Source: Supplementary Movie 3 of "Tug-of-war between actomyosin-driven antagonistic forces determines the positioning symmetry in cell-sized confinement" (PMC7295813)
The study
The authors use cytoplasmic extract of Xenopus laevis eggs, with actin left intact and no living cells, mostly enclosed in small oil-surrounded droplets. They ask how actin and myosin behave in a confined space and affect the position of internal bodies.

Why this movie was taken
It shows the extract in much larger, millimetre-scale volumes, for comparison with the cell-sized droplets. Three set-ups are side by side, labelled: PDMS-coated glass with oil (left), PEG-PLL-coated glass with air (middle), PEG-PLL-coated PCR tube (right). PEG coating reduces protein sticking. Top row: bright field. Bottom row, yellow: TMR-LifeAct, which binds actin filaments but not monomers. The extract protocol adds nocodazole to block microtubules; imaging is at about 20 °C. The printed clock runs from 0:00 to 10:00 (min:s); what zero marks is not stated. Chamber height is given as 100 µm. Scale bars are listed as 100 µm, which seems small for millimetre-scale samples, so treat them as uncertain.

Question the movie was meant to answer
How does the actin network in large volumes of extract change over time, and is this similar across the three surroundings?

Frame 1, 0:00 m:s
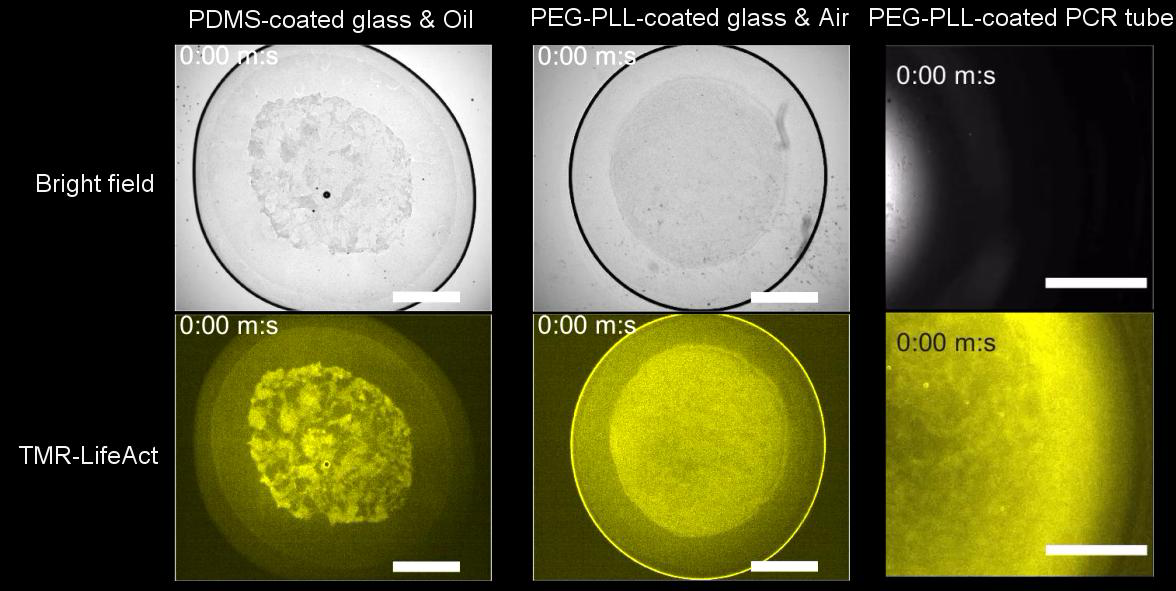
The system is the cytoplasm of frog eggs without the cells: actin monomers, nucleators, crosslinkers, myosin II, membranes and organelles, with nocodazole blocking microtubules so that actomyosin is the main force generator. In such extracts, filaments assemble into a crosslinked gel, myosin pulls on it, and the gel contracts while filaments turn over and return monomers to the fluid (PMC7173961). The experiment asks what this network does when the volume is far larger than a cell, and whether oil, air or a tube wall matters.

At clock zero, the network in both flat samples has probably already contracted, since the LifeAct-rich filaments occupy a central mass separated from the sample edge by a dimmer ring. Under oil that ring already contains a fainter LifeAct step near its outer edge, so some filaments lie outside the core. The central mass is visible in bright field too, so the gel probably holds organelles and other dense material. Under oil the actin has broken into dense clumps with gaps between them, suggesting uneven contraction; with air it remains a nearly uniform disc. The thin LifeAct line at the air boundary could be adsorbed protein or an edge effect. In the tube, actin still fills much of the view, mottled inside and brighter toward the wall, with no clear gap, so its contraction may be less advanced.

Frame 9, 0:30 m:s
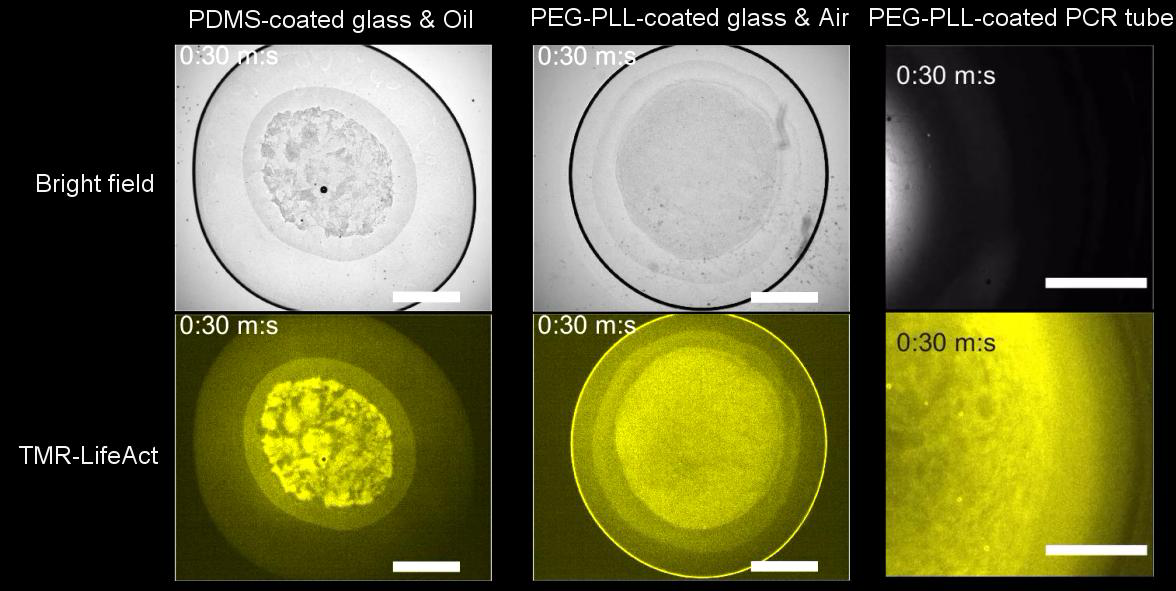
The actomyosin gel is contracting in all three set-ups, and in the flat samples a second network is closing in behind the first. Under oil the clumpy core loses about a fifth of its width while the sample edge stays put, so the gel shrinks within a fixed volume. Around it, the fainter LifeAct step that began near the edge sweeps inward faster than the core, halving much of the distance to it. This is probably new filaments, assembled in the fluid the first gel left behind, which myosin now pulls inward as a thinner gel; repeated waves of this kind are known in frog egg extract. The dim ring is thus probably a sparse network that is rebuilding. With air the core shrinks only about a tenth, but fainter outer bands also appear and move inward.

In the tube, embedded bright spots drift away from the wall, those nearer the wall farther (about a third more than those deepest in view), and the zone beside it dims, as expected if the whole gel is contracting inward toward a distant centre.

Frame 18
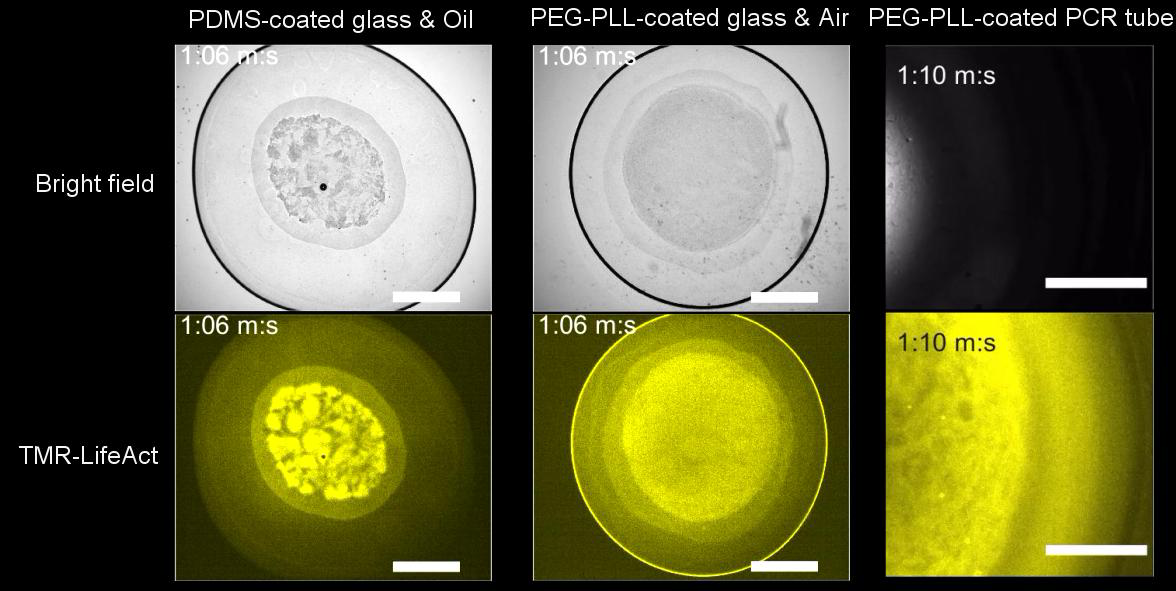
The first pulse of contraction has almost run out. The oil core loses about 11% of its width in 36 seconds, nearly all of it early: its shrinkage falls from close to 50% per minute at 0:18 to about 7% per minute at 1:06. Its clumps keep their arrangement as they draw together, so material is being compacted more than remixed. Resistance may rise as the gel and its trapped organelles crowd, or the pull may fade as connected filaments turn over. The second network still shrinks slightly faster than the core, narrowing the gap, but no longer rushes inward.

With air, the core shrinks by 5–9% yet stays almost uniform, with fainter bands still around it.

The tube shows the same layering and the same slowdown: the main gel gains a distinct edge by about 0:40, a dimmer gap separates it from a second LifeAct band nearer the wall, and its embedded spots fall to about a fifth of their starting speed. A dark inclusion rides inward with the gel, so material is moving with it. The shared slowdown suggests that the pulse belongs to the gel itself rather than to one kind of boundary.

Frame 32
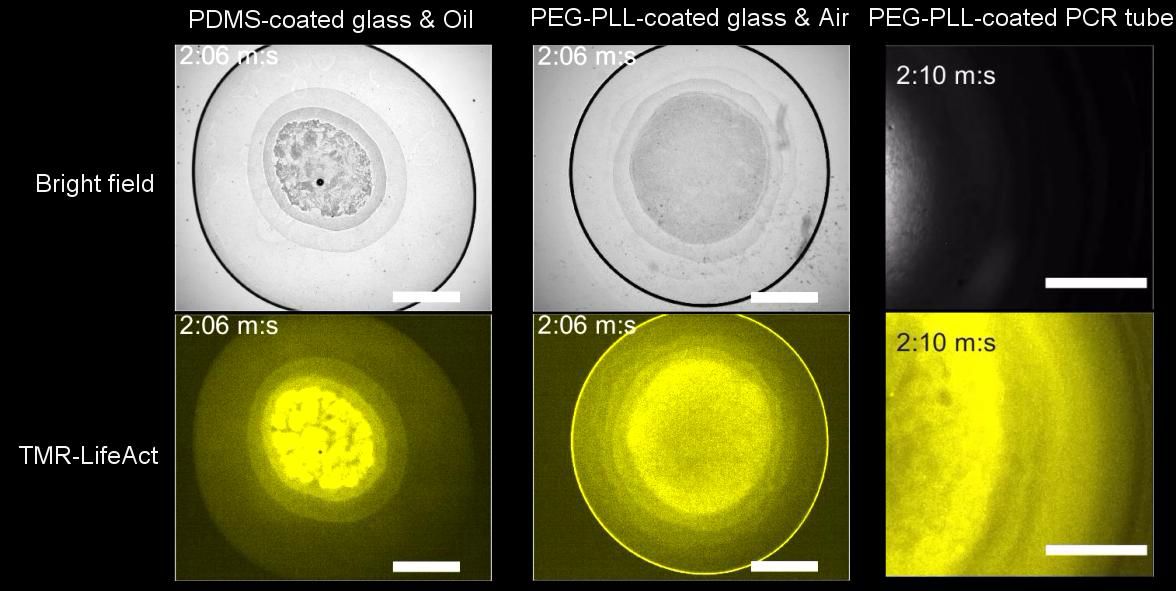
The oil sample has launched a third contracting network, and the core contracts in a second pulse as it closes in. A new faint boundary leaves the sample edge at about 1:05, races inward for about half a minute, then slows and settles just outside the second network. The core, almost stalled before, speeds up to about 24% per minute near 1:36 and then slows again, losing about a sixth of its width in the minute. Crowding alone therefore cannot explain the earlier stall; each new network probably grips and pulls the older gel, or the whole extract contracts in bursts. Roughly 75 seconds between waves may be the time turnover needs to supply enough filaments for a newly connected network; in smaller extract droplets turnover takes about a minute (PMC7173961). The core's gaps narrow as the clumps pack together and LifeAct brightens.

With air, the core shrinks by roughly 7–12%, ringed by closely spaced bands that leave the rim one after another, and its rim now outshines its centre. In the tube, the gel and its inclusions also speed up, from about 1:40 to 2:10, while thin LifeAct bands fill the former gap. Repeated layers and a second pulse therefore occur there too.

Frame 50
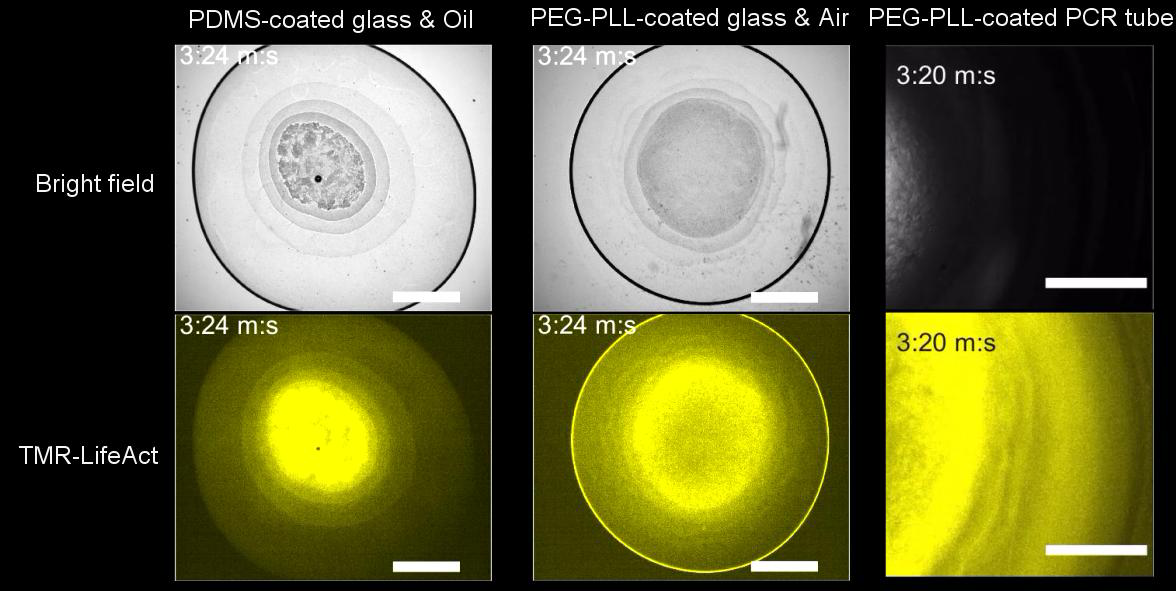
Under oil the extract has begun a fourth round of assembly and contraction, so the cycle is repeating with a fairly steady spacing. A faint new boundary crosses the outer fluid at about 2:40, roughly a minute and a half after the third, then closes in while the earlier layers stay nested and tighten around the core. The core follows the same beat: its shrinkage dips to about 5% per minute near 2:30 and rises to about 12% per minute near 3:12. This fits the idea that filaments must turn over and rebuild before the fluid can again connect into a network that myosin can pull, and that the new layer is mechanically coupled to the old ones.

The core loses about a ninth of its width overall, less per minute than before. Its LifeAct gaps disappear as the clumps pack, although bright field still shows coarse texture and saturated signal may hide remaining gaps.

With air, the core shrinks by just under a tenth while further faint fronts leave the rim, not in step around the sample. In the tube, the gel edge and a dark inclusion behind it move inward by similar distances, and another thin LifeAct band forms beside the wall between about 2:40 and 3:20. The cycle therefore continues in all three set-ups.

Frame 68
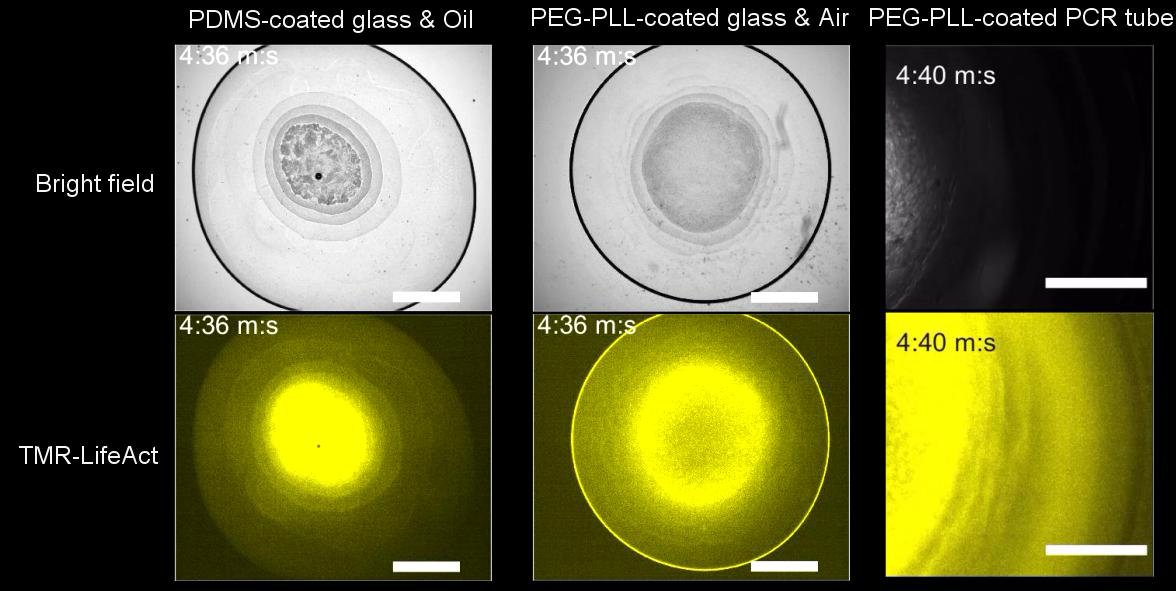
The gels are compacting ever more slowly while a fifth network closes in under oil. The core loses only about 7–8% of its width in 72 seconds, and its clumps keep their arrangement. The fourth network has closed in and slowed outside the denser layers, as the earlier ones did. A fifth front leaves the sample edge at about 4:05 and is sweeping inward by 4:36, an interval of about 90–100 seconds. The outer fluid therefore still has enough recycled actin and active myosin to reconnect and contract, although the front is only about half as strong in LifeAct as the third was, probably because less actin remains outside.

With air, the core shrinks by roughly 6–8%, a new faint band moves in from the rim at about 4:00, and the LifeAct rim still outshines the centre. The centre has itself brightened since the start, so the contrast comes from faster packing at the rim; arriving bands may be adding material there. In the tube, the gel edge creeps inward and another thin band forms behind it between about 4:00 and 4:40, so new networks also keep arising there.

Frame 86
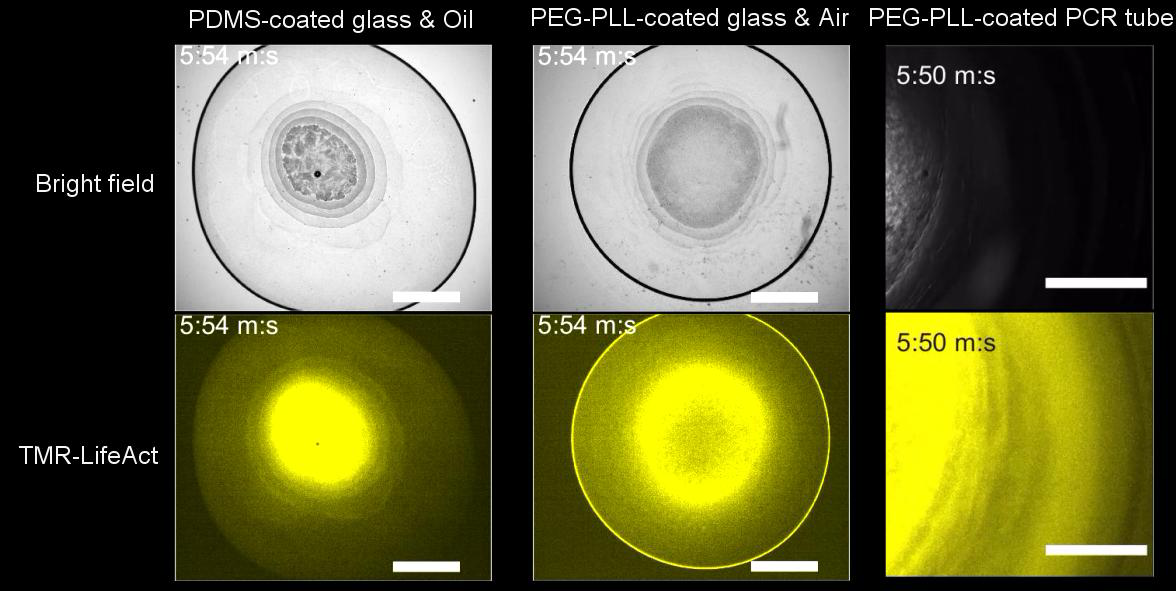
The oil sample completes its fifth round of network assembly and contraction. That boundary moves inward and ends as a very faint layer just outside the fourth, while the older layers tighten around the core. Successive networks therefore stack rather than visibly merge. The core shrinks about 7% in 78 seconds, with its clumps still in the same arrangement, and still shows a small pulse: shrinkage reaches nearly 7% per minute at about 4:54 as the fifth front arrives, then falls to about 4%. By the end a sixth front is just starting at parts of the sample edge, so the outer fluid still recycles actin into connected gel.

With air, the core loses roughly 6%, and its relatively LifeAct-poor centre becomes more distinct. Bright field also shows a denser rim, so gel material is probably packing at the periphery. LifeAct does not fall in the centre, so the contrast does not need net filament loss there. In the tube, the gel edge and thin bands move inward together, and another faint band separates near the wall at about 5:20–5:50.

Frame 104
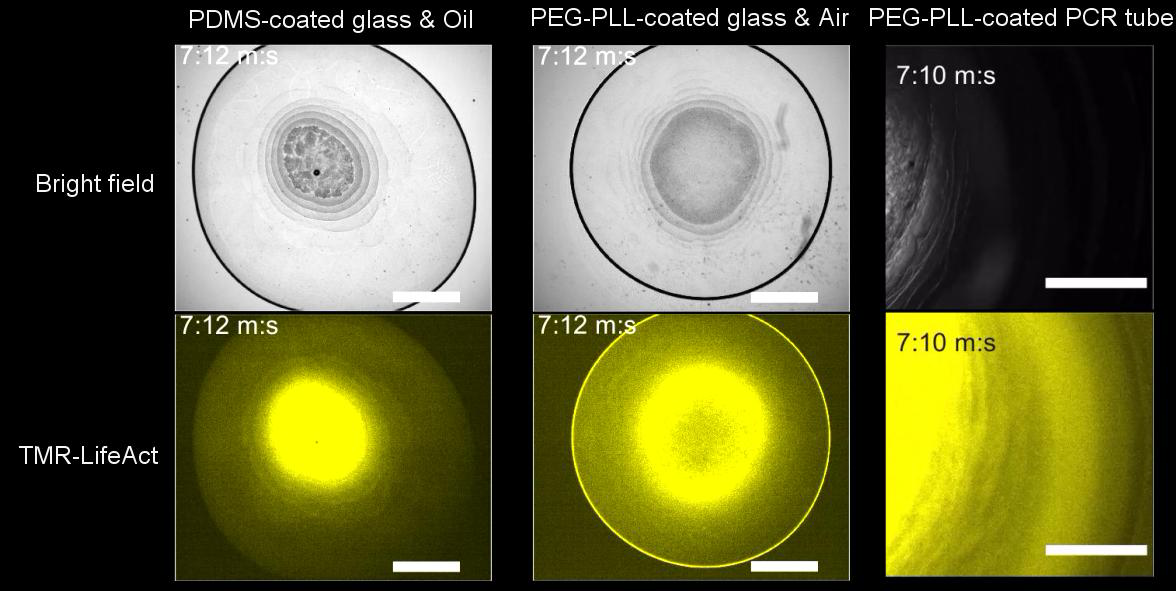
A sixth network forms and closes in under oil, although its edge is harder to see than the earlier ones. It crosses the outer fluid at about 6:00–6:20, roughly 100 seconds after the fifth, and by 7:12 lies just outside the nested layers. The outer fluid therefore still holds enough actin, crosslinker and active myosin to make a connected gel, but its LifeAct step is less than half that of the third, so less material probably takes part. The core loses only about 6% of its width while its clumps keep their arrangement, and its answering pulse is now slight. The surrounding layers draw in with it, so their bright-field edges become more closely nested. LifeAct shows the inner layers less clearly, probably because they lie within the core's glare.

With air, the core shrinks about 5%, keeping its dense rim and relatively LifeAct-poor centre, and another faint front leaves the rim at about 7:00. In the tube, the gel edge moves inward, a further band separates near the wall at about 6:30–6:50, and fine bright-field lines multiply parallel to it. These lines are probably the edges of successive layers pressed together.

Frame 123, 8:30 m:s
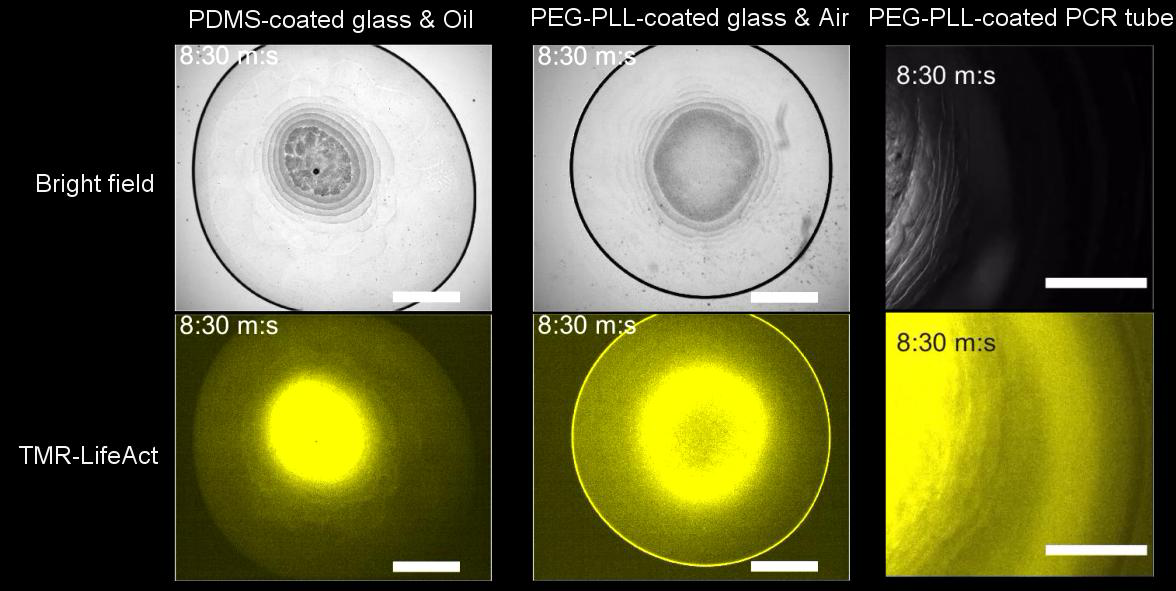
The older gels are still compacting slowly, and the outer fluid under oil makes a seventh network. Its front leaves the sample edge at about 7:20–7:45, not everywhere at once, and by 8:30 it is the faint, scalloped outline beyond the nested layers, weakly matched in LifeAct. The spacing, about 100 seconds or slightly more, is longer than at the start but the cycle has not stopped. The lobed front suggests a sparse network that connects and gathers unevenly. The oil core loses about 5% of its width in 78 seconds, and its clumps keep their arrangement inside the nested layers.

With air, the core shrinks by roughly 4–5%, keeping its dense rim and relatively LifeAct-poor centre, while the latest faint band moves in toward several closely spaced layers. In the tube, another band forms at about 7:30–8:20, the coarse inner gel retreats farther from the wall, and the fine parallel lines at its margin become more numerous and prominent. This supports the idea that thin layers keep stacking there. Buckling could also add lines; contracting actomyosin sheets in other work buckle at their periphery, but with folds running perpendicular to the edge (PMC6018151), unlike the lines here.

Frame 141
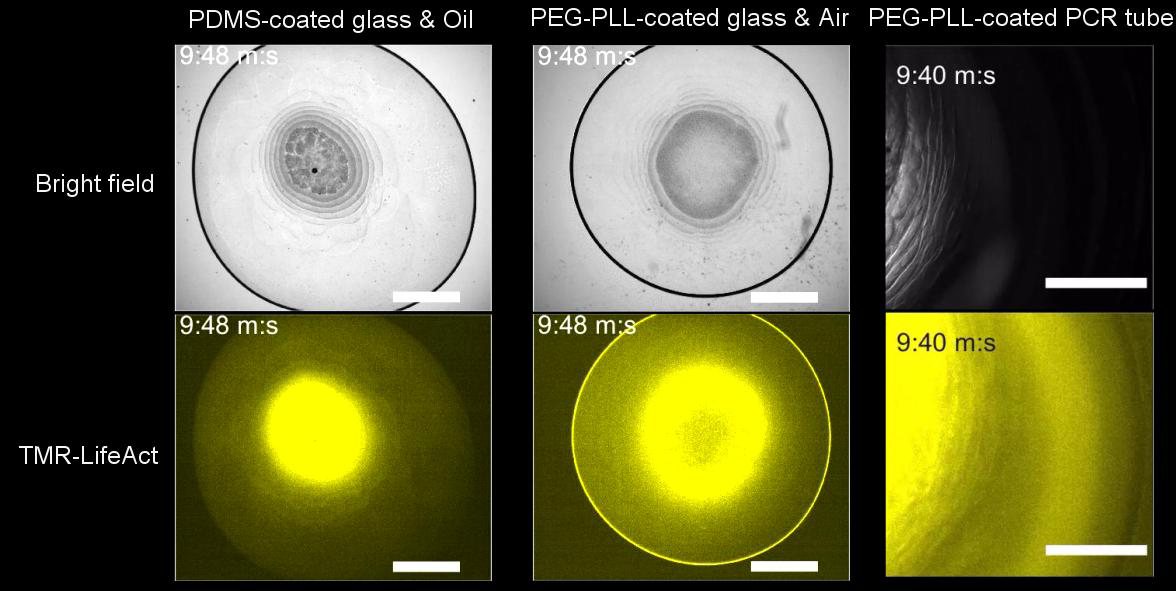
The oil and air cores approach a slow, compacted state, but network formation has not stopped. Under oil the core loses about 4–5% of its width in 78 seconds, its clumps stay in place and the nested layers tighten slightly. The scalloped seventh network joins the outside of the stack, and an eighth, fainter front moves in, from about 9:05 on one side of the sample and only about 9:45 on another. Waves are therefore weaker and less coordinated around the edge, but still come about every 100 seconds. With air the core shrinks 3–4%, its dense rim and relatively LifeAct-poor centre are little changed, and faint bands still move in. In the tube the coarse inner gel has nearly left the view; the fine layers behind it are carried inward at almost the same speed as several minutes before, so contraction there has hardly slowed.

All three samples therefore share long-lasting inward contraction and repeated layering, which suggests that assembly and myosin's pull within the extract, rather than one particular boundary, set the cycle. The waves are clearest and best coordinated under oil. With one sample of each shown, and coating and geometry differing too, the cause of that difference remains open.

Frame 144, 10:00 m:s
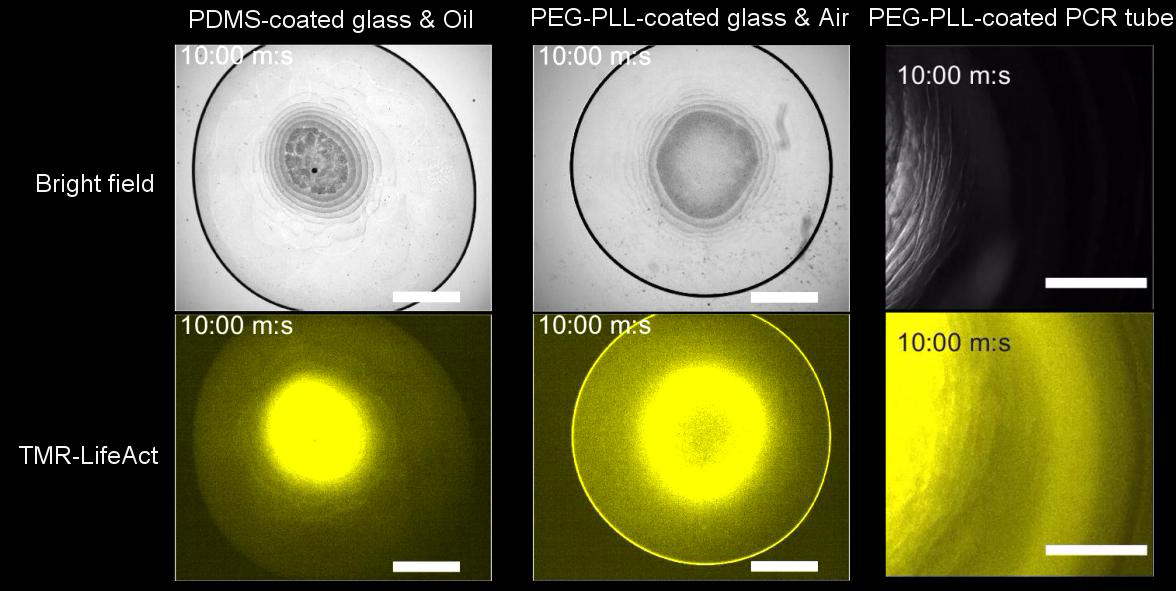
The flat samples barely change in these last 12 seconds. Under oil and with air, the cores, the nested layers and the relatively LifeAct-poor centre in air hold their arrangement. The oil core shrinks by only about half a percent, as its previous pace predicts, so this near-stillness does not show that myosin has stopped pulling. In the tube, over 20 seconds, the fine layers at the gel margin are carried inward by about 1% of the width in view, the same slow pace as before.

Under oil, the faint, lobed eighth front is still closing in where it started last, so the cycle in the outer fluid is weak but running at the end. The movie therefore ends with compact, layered gels in all three surroundings. Whether dense packing, loss of actin turnover or fading myosin activity sets the final slowdown of the cores cannot be told from these images.

